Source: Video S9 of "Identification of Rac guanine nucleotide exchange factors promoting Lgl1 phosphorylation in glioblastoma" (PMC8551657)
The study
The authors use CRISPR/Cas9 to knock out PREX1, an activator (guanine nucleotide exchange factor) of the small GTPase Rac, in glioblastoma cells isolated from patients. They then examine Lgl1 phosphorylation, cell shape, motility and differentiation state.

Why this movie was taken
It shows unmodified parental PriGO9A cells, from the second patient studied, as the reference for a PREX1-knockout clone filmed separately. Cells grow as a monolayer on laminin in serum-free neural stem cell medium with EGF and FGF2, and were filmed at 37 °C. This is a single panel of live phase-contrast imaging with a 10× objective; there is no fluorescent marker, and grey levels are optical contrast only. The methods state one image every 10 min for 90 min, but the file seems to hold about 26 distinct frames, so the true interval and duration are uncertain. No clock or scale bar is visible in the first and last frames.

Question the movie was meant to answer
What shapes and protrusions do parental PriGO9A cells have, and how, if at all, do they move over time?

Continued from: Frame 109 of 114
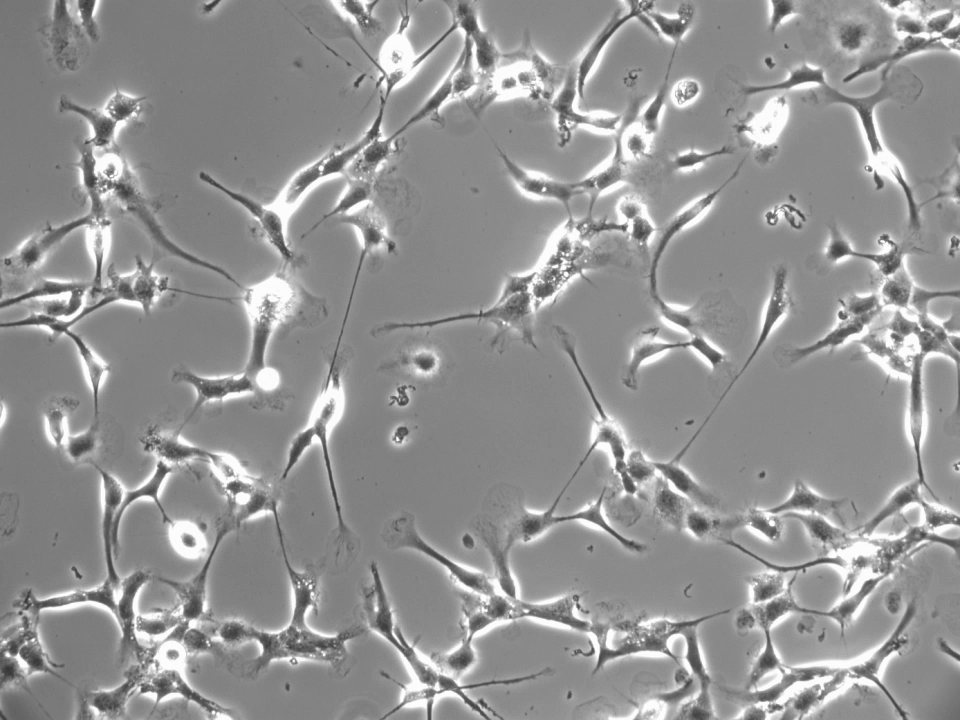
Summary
PriGO9A cells probably move by a cycle of Rac-driven protrusion, adhesion to laminin, myosin II contraction and rear release; none of these was labelled. The file holds 19 distinct images, each repeated for about six frames, so it would span about 3 h if the stated 10 min interval applies; apparent suddenness within one step means little. At frame 1 the population mixed spindles, fan-fronted cells, multipolar cells, clusters and spheres. By frame 19, one spindle had advanced with its fan and joined a chain. Two spheres probably divided: at the lower right, one became two-lobed at 19 and two spreading cells by 31; at the right edge, one elongated at 37 and was two bodies by 43. Frames 31–43 also showed tether loss, new processes and rounding. By 55 links were forming, and around 61 other rounded cells respread singly. Around 73 some lamellae collapsed. By 85 a broad veil had become a taut link, and by 97–109 collapsed cells had rebuilt protrusions. Clusters mostly stayed put while their margins reshaped. The lower-left cell rounded up by frame 7, was spherical by 55 and oval at 109, but never visibly divided. Loose granular bodies late in the movie suggest some death.

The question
Partly answered. Parental cells are highly variable: bipolar spindles, fan-fronted cells, multipolar cells, compact spheres and linked chains (frames 1, 43, 109). Their protrusions include broad, ruffling lamellae, pointed processes and long thin tethers, most of them changeable. They do move: a spindle advances fan-first by frame 19, and the large haloed cell shifts steadily, by roughly two of its body widths from frame 1 to 109. However, much of the activity is reshaping or reconnecting with little displacement. Speed and persistence need tracking with a confirmed interval and scale. In the film of knockout clone 18, successive images resemble each other more (correlation about 0.85, against 0.69 here), hinting at less change per step, but one film each, with different cell arrangements, cannot establish PREX1's role. Lgl1 phosphorylation is not visible.

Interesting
First, one right-centre spindle appears to keep its long process to a cluster throughout, while that process shortens by frame 55 and is much longer by 109. It could be a stable tether resembling the tumour microtubes described in other glioblastoma work. Persistence is fairly clear; identity is a guess. Test with membrane and actin labels, calcium imaging and laser cutting.

Second, ring-like round cells stay lodged in the upper-left and lower-left groups from frame 1 to 109, apparently shifting with them. They could be poorly adherent, dying or engulfed cells. Persistence is moderately sure; the cause is unknown. Test with viability dyes and confocal sections of membrane-labelled cells.

Third, the lower-left cell's prolonged rounding could be delayed mitosis or failed spreading. Unlike the two spheres that divided, which were bright throughout, it keeps a dark centre inside its halo, so failed spreading seems likelier, though this is a guess. Rounding without visible division is clear; the cause is not. Test with a live histone reporter and a known frame interval, then compare mitotic arrest with myosin II inhibition.

